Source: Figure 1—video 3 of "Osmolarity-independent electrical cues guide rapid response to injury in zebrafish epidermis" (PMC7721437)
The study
The authors tear the tailfin skin of living, anaesthetised zebrafish larvae (3 days post fertilization) with a fine glass needle (laceration), film the basal layer of the two-layered epidermis, and test which physical cues from the surroundings affect the response to injury.

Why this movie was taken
It is part of the basic description of laceration wounds, at higher magnification. Basal epidermal cells express LifeAct-EGFP, which labels filamentous actin (grey, brighter where there is more labelled actin). The line also carries myl9-mApple, not shown here. Single panel; each frame is a maximum-intensity projection of a spinning-disk confocal stack, about 30 s apart, with a printed clock from 0.0 to 19.0 min. The wound lies outside the field, to the right (posterior), and was made shortly before filming (a few minutes by the video caption, about 1–2 min by the figure legend), so clock zero is not the moment of wounding. The dark patches near the top are neuromasts of the lateral line. Scale bar 20 µm.

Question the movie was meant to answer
What do basal cells and their actin do in the minutes after a nearby wound, across the field?

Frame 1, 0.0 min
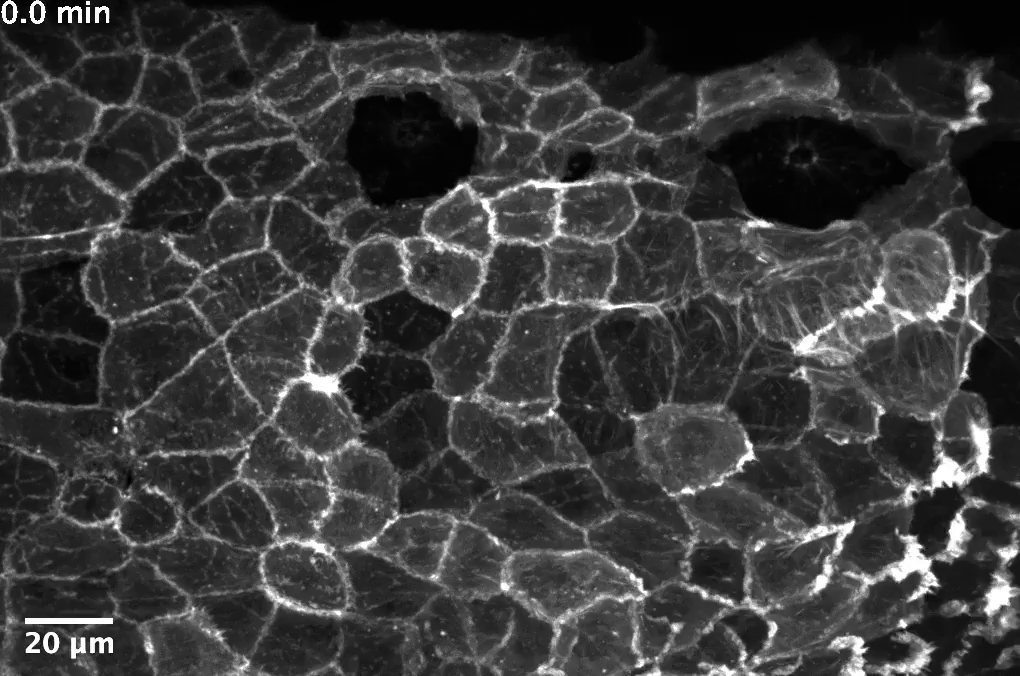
The system is the basal layer of the larval tailfin epidermis: a sheet of cells joined to each other and resting on basement membrane, beneath a superficial layer that seals the fish from fresh water. In intact skin these cells stay put, with actin mainly in a cortex along their junctions. A tear breaks the barrier, mixing fresh water with saltier interstitial fluid and disturbing the skin's electrical potential. From other work, either change could tell cells that a wound exists and where. Basal cells are known to crawl toward wounds using Arp2/3-driven lamellipodia; this movie asks how soon and how far from the tear they do so.

The response has already begun, and it is graded. Anterior cells still look close to resting: polygonal, with thin LifeAct outlines and scattered puncta. Nearer the wound, cells concentrate F-actin in thick, ragged bands, often on their posterior, wound-facing sides, probably early lamellipodia pushing under or over neighbours. Some also carry long actin bundles, which could reflect tension or stretching from the tear. A few cells further forward have one bright side too, so polarization is not confined to the margin. Very dim cells probably express less LifeAct, so brightness is best compared within a cell. Whether cells are moving cannot be judged yet.

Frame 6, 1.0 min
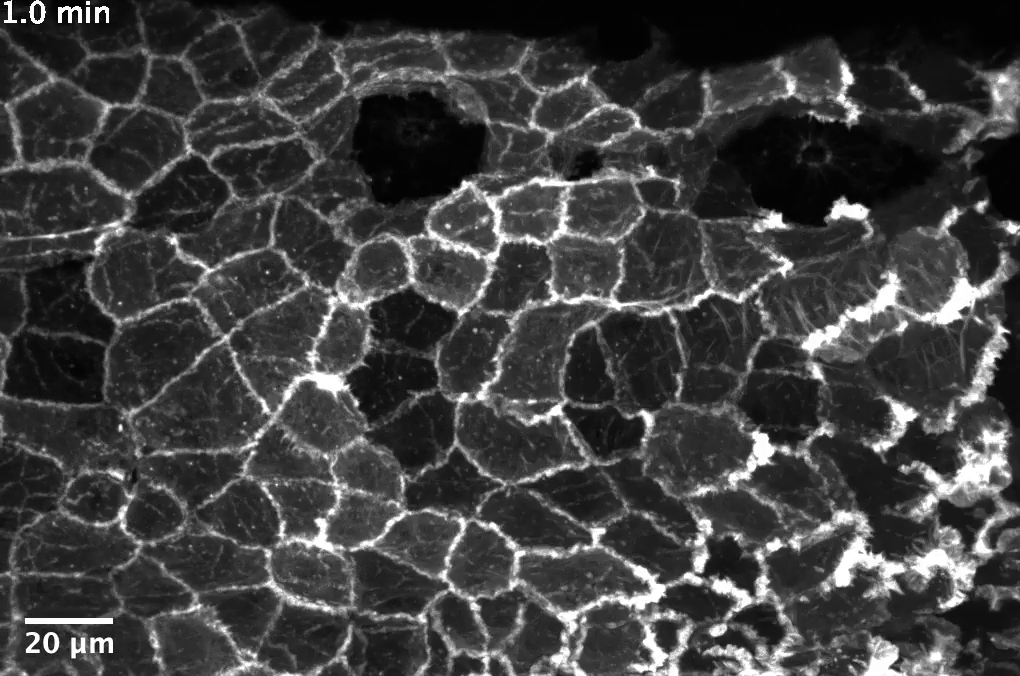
The basal cells are building lamellipodia at speed. F-actin bands on their wound-facing sides thicken into broad, ruffled fringes within a minute, too fast for new gene expression, so existing actin is probably being rapidly assembled, likely through Arp2/3, which zebrafish basal cells need for early lamellipodia after a burn [PMC11361710]. Several posterior cells carry this edge 3–6 µm toward the wound, but the tissue around them moves too: the posterior neuromast shifts about 3 µm, the anterior neuromast and anterior cells only about 1 µm. The sheet is therefore lengthening, and only the larger advances clearly exceed stretch.

Recruitment also spreads forward. Cells with smooth junctions at the start now carry thick actin on their posterior corners, including cells beside the posterior neuromast and a row farther from the tear. Even the most anterior cells, still polygonal, gain roughly 15% in F-actin contrast along their borders while their interiors do not brighten, so a weak response may already reach the whole field.

As edges brighten, the fine bundles and diffuse actin inside several cells fade, notably in the rounded bright cell mid-field. Disassembly may be releasing monomer for the front, or tension on the bundles may be relaxing; a small focus change could contribute. The earlier bands now look more convincingly like lamellipodia.

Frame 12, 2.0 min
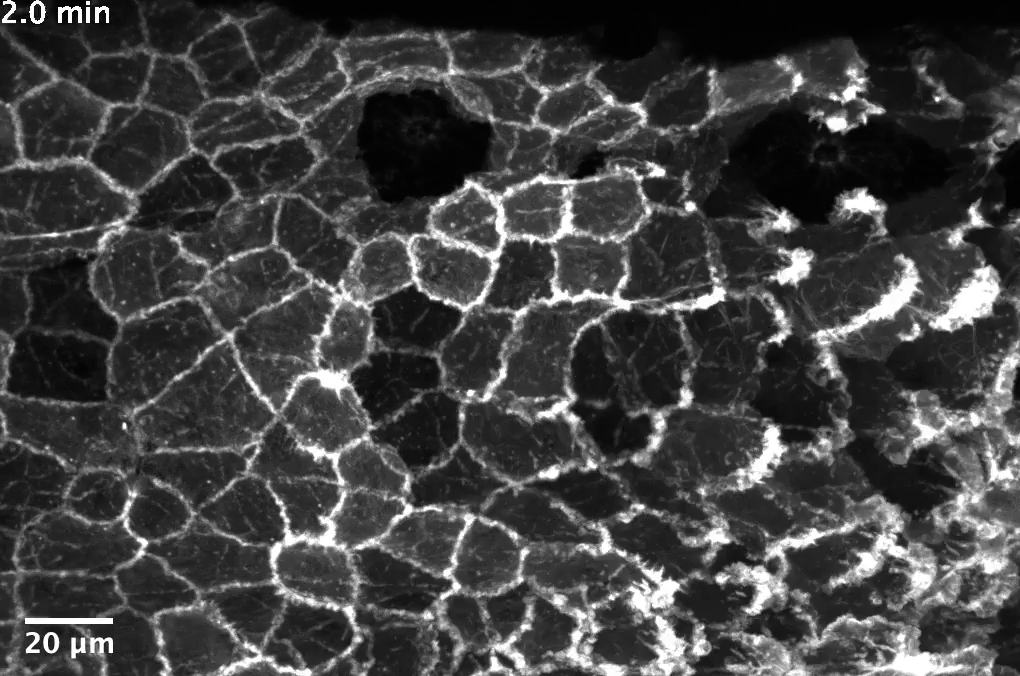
The wound-side basal cells have moved from building protrusions to crawling on them, probably as Arp2/3 networks push on new adhesions. Compact F-actin bands spread into crescents fringed with fine spikes. One dim posterior cell's front advances steadily, about 5 µm in this minute, and fans over or under its neighbour; the projection cannot say which. Nearer the wound and ventrally, smooth shared outlines break into separate ruffled fronts, although actin alone cannot show whether junctions have opened.

The sheet keeps stretching. The posterior neuromast again shifts about 3 µm toward the wound, the anterior one about 1 µm, and the most anterior cells slightly less. A rigid drift would move all of them equally, so the tissue is lengthening, perhaps pulled by crawling cells or still yielding to the tear.

Parallel bundles behind the largest crescent give way to short, scattered filaments, supporting remodelling. Mid-field borders thicken further forward, while the most anterior cells remain polygonal.

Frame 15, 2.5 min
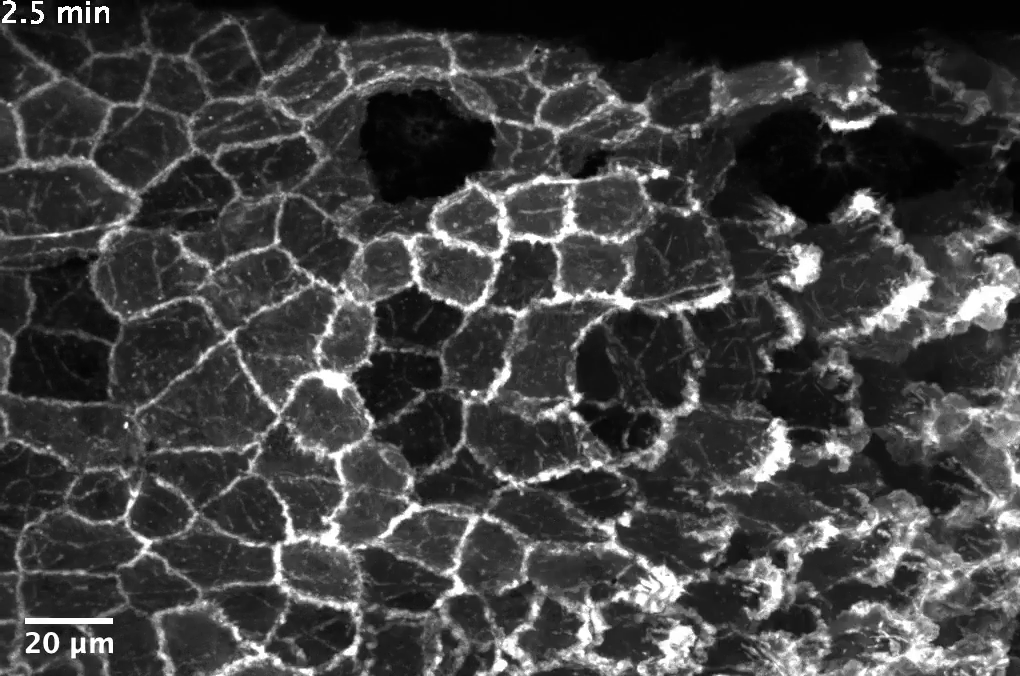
The wound-side basal cells are flattening and extending their fronts. Ahead of the compact F-actin bands, several cells, especially ventrally, now spread broad, thin lobes with dimmer LifeAct. These are probably sheet-like lamellipodia, though rounded ones could include folded ruffles or blebs. Behind some fronts, jagged borders have been replaced by streaks running roughly toward the wound, perhaps bundles coupling the advancing edge to adhesions or lines of tension.

Part of the advance is shared by the tissue. The posterior neuromast moves another 2 µm or so in 30 s, at least keeping up its earlier pace, and the large crescents beside it advance about as much. The dim cell's front and the largest ventral lobe gain more, roughly 3–4 µm, so active protrusion is clearest there; crescent displacement alone is not proof of independent crawling.

The anterior neuromast and most anterior cells barely move, so the sheet is still stretching. Anterior cells stay polygonal; their borders hold the slight F-actin gain made earlier and add little in this half minute, except ventrally, where they brighten a little more.

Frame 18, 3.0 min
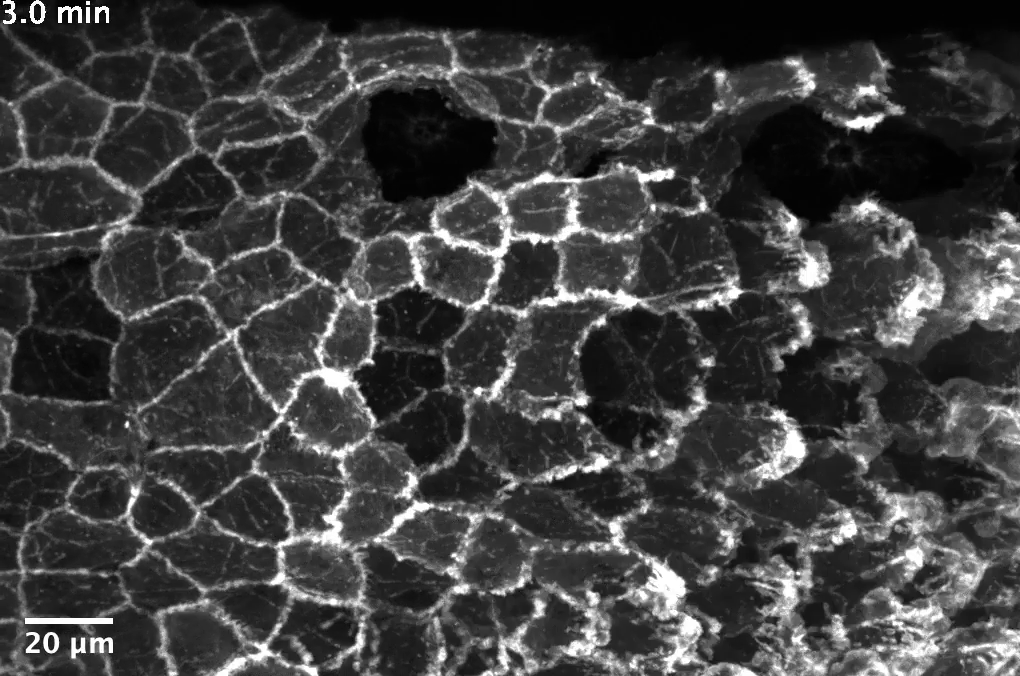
The wound-side basal cells are now broadening their fronts as well as pushing them forward, as if Arp2/3 networks were spreading into wider lamellipodia. The large crescent ventral to the posterior neuromast gains about 3 µm in 30 s and changes from a compact, slanted band to a rounded edge, with patchy LifeAct behind it. That patchiness probably reflects older actin disassembling or folding into ruffles as new network assembles at the front. Nearest the wound, smooth, dim lobes enlarge, favouring thin sheets over persistent thick bands, although blebbing is not excluded.

The posterior neuromast moves only about 1.5–2 µm, so several crescents now outpace it. This strengthens the case for active advance, though tissue farther ventrally may be stretching faster than the neuromast shows. Mid-field cells shift posteriorly by only about 1–2 µm and keep their thick borders. The most anterior cells remain nearly still and polygonal, yet the borders just behind them have gained roughly 20–40% in F-actin contrast since filming began. They may be reinforcing junctions, under tension or in weak response to the cue, without crawling, so movement stays graded even where actin responds.

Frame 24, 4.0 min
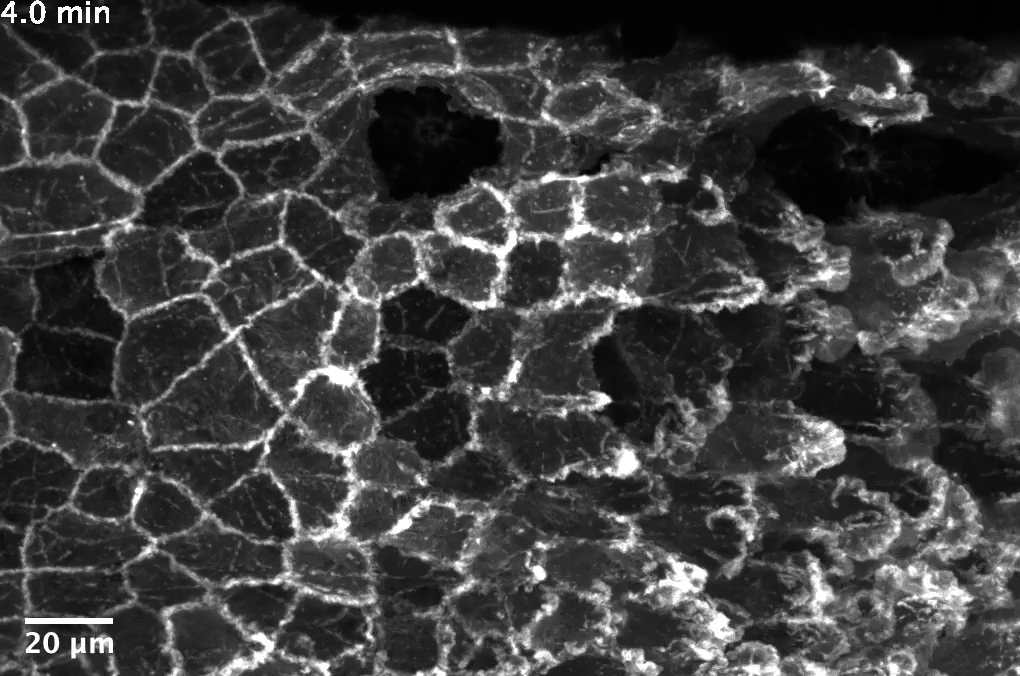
The basal cells nearer the wound are now advancing faster than the tissue around them. The bright-fronted cell ventral to the posterior neuromast extends its edge about 10 µm in this minute, while the neuromast moves about 4 µm, so stretch measured there explains less than half of the advance. Its compact F-actin band spreads into a deeper fan streaked toward the wound, probably Arp2/3 network reorganizing with ribs or folds. A dim neighbour spreads a smooth, weakly labelled lobe ahead of its actin, consistent with a thin lamellipodium.

Other ventral cells fold F-actin into curled arcs, probably ruffles where the edge lifts instead of gripping, though overlapping neighbours could look similar in projection.

Active protrusion is also reaching farther forward: two mid-field cells bordering a large dim cell push their posterior corners about 6–7 µm, and that dim cell's own wound-facing outline becomes ruffled. More anterior cells shift only about 1–2 µm or less and stay polygonal, so the response remains graded.

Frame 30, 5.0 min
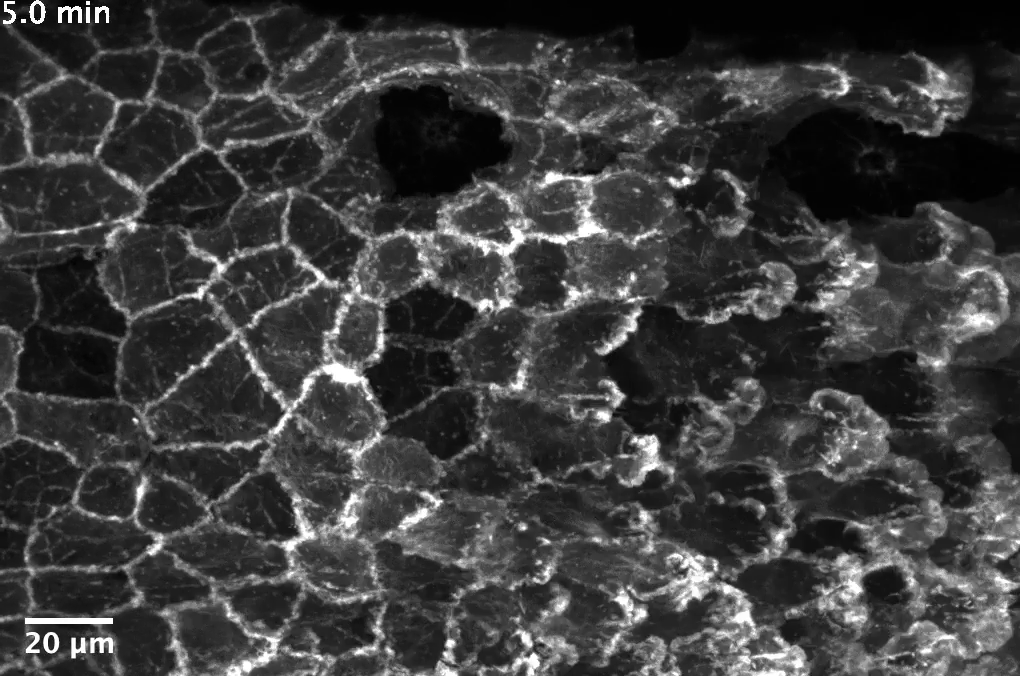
The basal cells nearer the wound sustain their crawl while turning dense actin fronts into broader fans. The bright-fronted cell advances another 10 µm or so while the posterior neuromast again moves about 4 µm, so its speed holds. Its compact F-actin front widens to about 20 µm and opens into a bright rim around a patchier interior, as expected if actin assembles at the edge and is dismantled or folded behind it. A cell farther forward makes a similar change, rounding its jagged, slanted front into a lobe.

The hooked arc in a ventral cell shrinks as that cell's edge advances about 9 µm, supporting a transient ruffle. Nearby, an actin-ringed dark pocket grows steadily to roughly 10 µm; it could be a gap between cells, a dim cell or an enclosed space.

The response also spreads forward. Some mid-field borders blur into diffuse meshwork, probably junctional actin reorganizing or thin protrusions spreading across neighbours. The anterior neuromast moves about 1.5 µm, only slightly more than in the minute before, so tissue stretch there grows little while actin changes. The most anterior cells shift less than 1 µm and stay polygonal.

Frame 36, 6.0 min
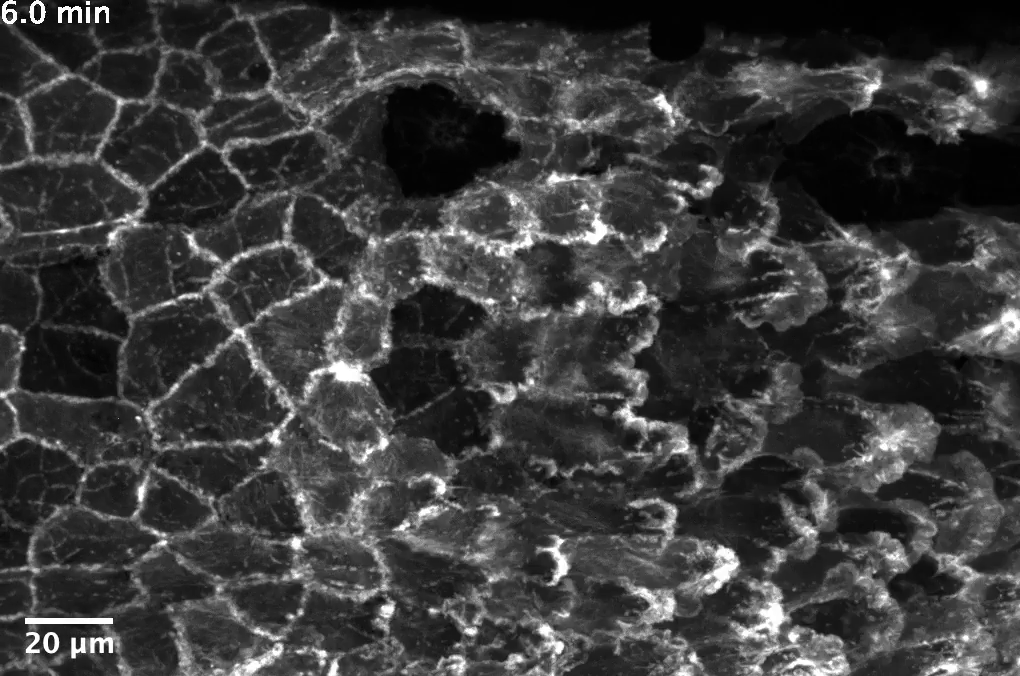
The basal cells nearer the wound keep crawling at a steady rate while the shape of their fronts turns over. The bright-fronted cell gains about 11 µm, its posterior neuromast neighbour about 4 µm. Its bright rim gives way to a dense, spoked F-actin patch behind a dimmer, scalloped lobe, probably a thin new lamellipodium with older network folded or bundled at its base. A neighbouring ventral cell spreads a similarly broad fan, advancing about 12 µm.

Fronts can also collapse: near the tear, one curved rim condenses into a bright focus with radiating streaks, perhaps by folding or myosin-driven contraction. The dark pocket becomes irregular as a lobe pushes against it, favouring a space or dim cell between moving neighbours over a rigid enclosure.

Activation spreads in mid-field. Cells posterior to the anterior neuromast replace borders with scalloped or hooked ruffles, and one bright shared border fades into diffuse meshwork as ruffles appear beside it. Whether adhesion itself has loosened remains unknown. The most anterior cells stay polygonal and nearly still.

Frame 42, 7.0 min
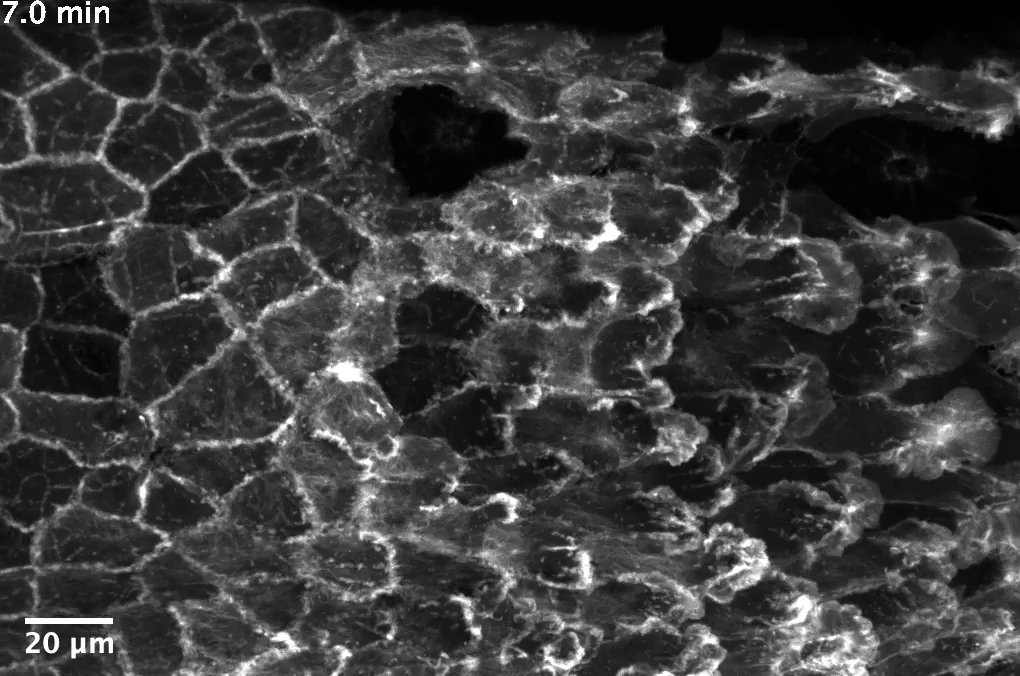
The fastest leading basal cell is gaining speed as its front matures into a smooth lamellipodium. The bright-fronted cell gains about 14 µm, evenly through the minute, up from about 11 µm, while the posterior neuromast moves only about 3 µm, so tissue stretch explains little of this gain. Its neighbours do not share the acceleration: typical wound-side movement holds at about 7–8 µm/min, so the response as a whole has reached a plateau. The fast cell's scalloped margin rounds into a broad, dimmer lobe, with F-actin streaks converging on a focus behind it. This supports the earlier reading of a thin new network with older actin bundled at its base, possibly with myosin's help. The cell just ventral to the posterior neuromast takes a similar shape and advances about 8 µm.

Smooth spreading is not universal. A cell farther ventral and anterior folds its bright front into a crumpled ring yet still gains about 7 µm, so ruffling does not mean stalled movement.

Mid-field, thick borders posterior and ventral to the anterior neuromast fade into diffuse meshwork, continuing the forward spread. Beyond them, the most anterior cells keep their outlines and positions.

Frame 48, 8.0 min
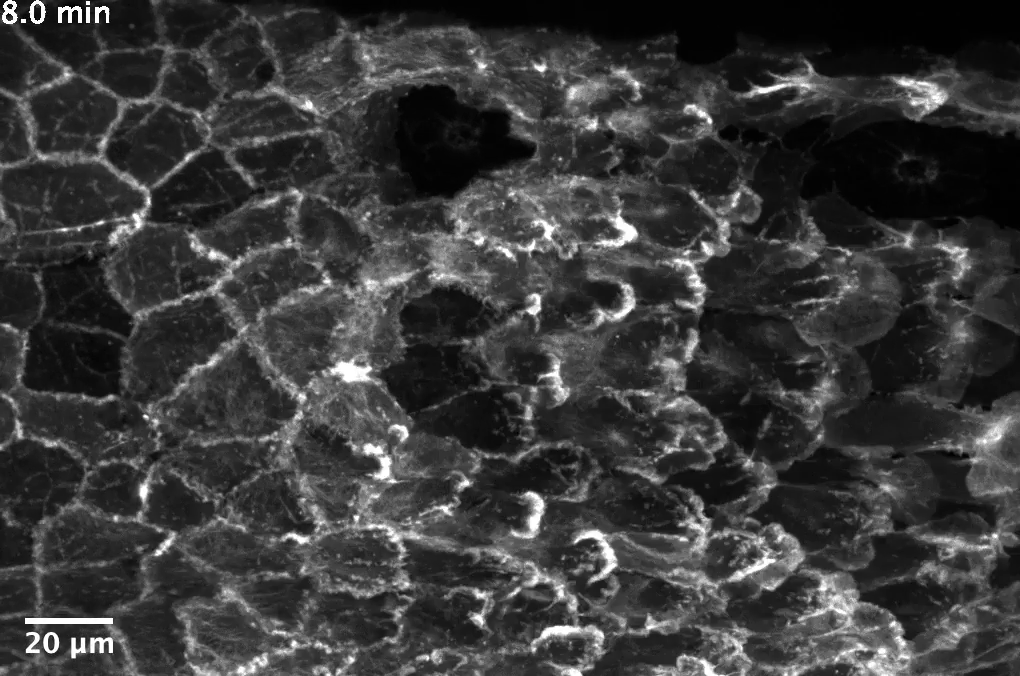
The crawling form is spreading through the basal sheet: more wound-side cells now carry smooth, dim lamellipodia, while cells farther forward are just building their bright fronts. Below the posterior neuromast, several ragged fronts become rounded lobes and advance about 9–13 µm, while the neuromast moves only about 2 µm, so most of the gain is active. Converging streaks behind some of these lobes suggest that the thin network at the edge is probably feeding older actin rearward into bundles. The bright-fronted cell's actin focus moves about 11 µm, so the cell body follows its front, which now leaves the field. Hairline dark slits appear along this cell's flanks, perhaps the first strain on its contacts with slower neighbours.

The crumpled ring opens into a rounded lobe around an F-actin bar, supporting a fold that can spread again.

Mid-field cells condense F-actin into compact crescents on their wound-facing ends and gain about 4–7 µm. They resemble the bands posterior cells showed minutes earlier, as if following the same sequence with a delay. New hooks appear at the edge of the polygonal region; beyond it, the most anterior cells hold still.

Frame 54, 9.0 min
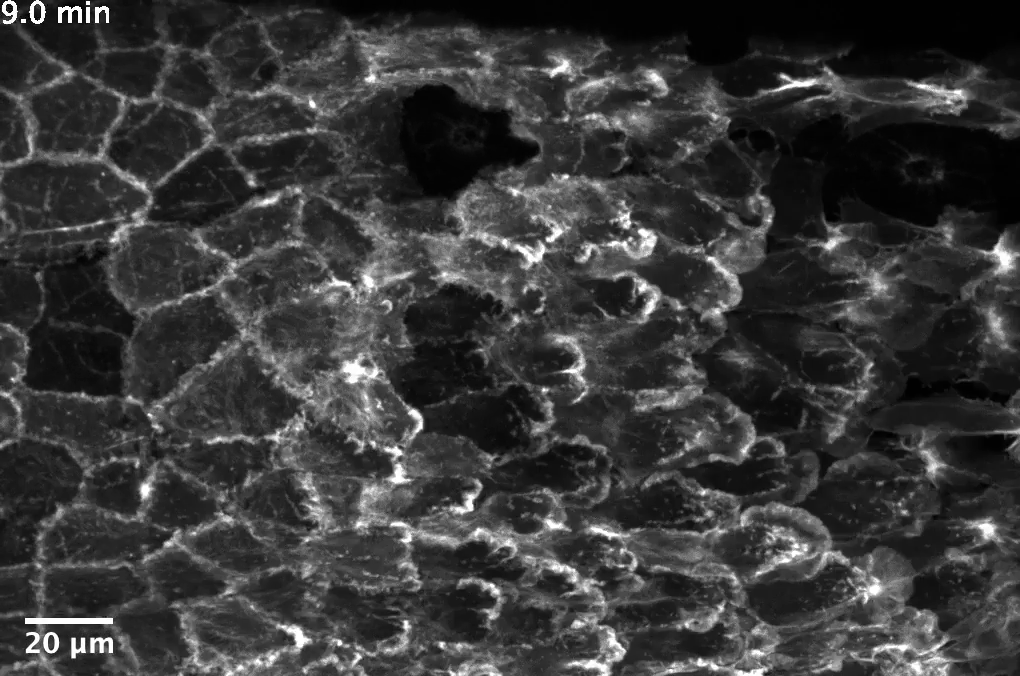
The basal cells nearer the wound are now moving as whole crawlers, with rears keeping pace with fronts. A long, dim cell whose bright front has left the field draws its tapered rear about 11 µm toward the tear, while the posterior neuromast moves only about 2 µm. Beside it a dark, thread-spanned slit widens, perhaps cells parting with retraction fibres between them, although a very dim cell could look similar.

Fronts keep maturing. In a ventral cell, ragged F-actin becomes a focus within 30 s while a smooth fan advances about 12 µm ahead of it, probably older network gathered by rearward flow or contraction. Its neighbour's F-actin bar breaks into clumps inside a rimmed lobe that gains 6–7 µm, so the bar was transient.

Several mid-field crescents loosen into scalloped or rounded fronts and gain about 6–7 µm, supporting the delayed-sequence idea. A very bright shared border shrinks as a neighbouring cell's front extends. Bright corners appear at the edge of the polygonal region; the most anterior cells stay still.

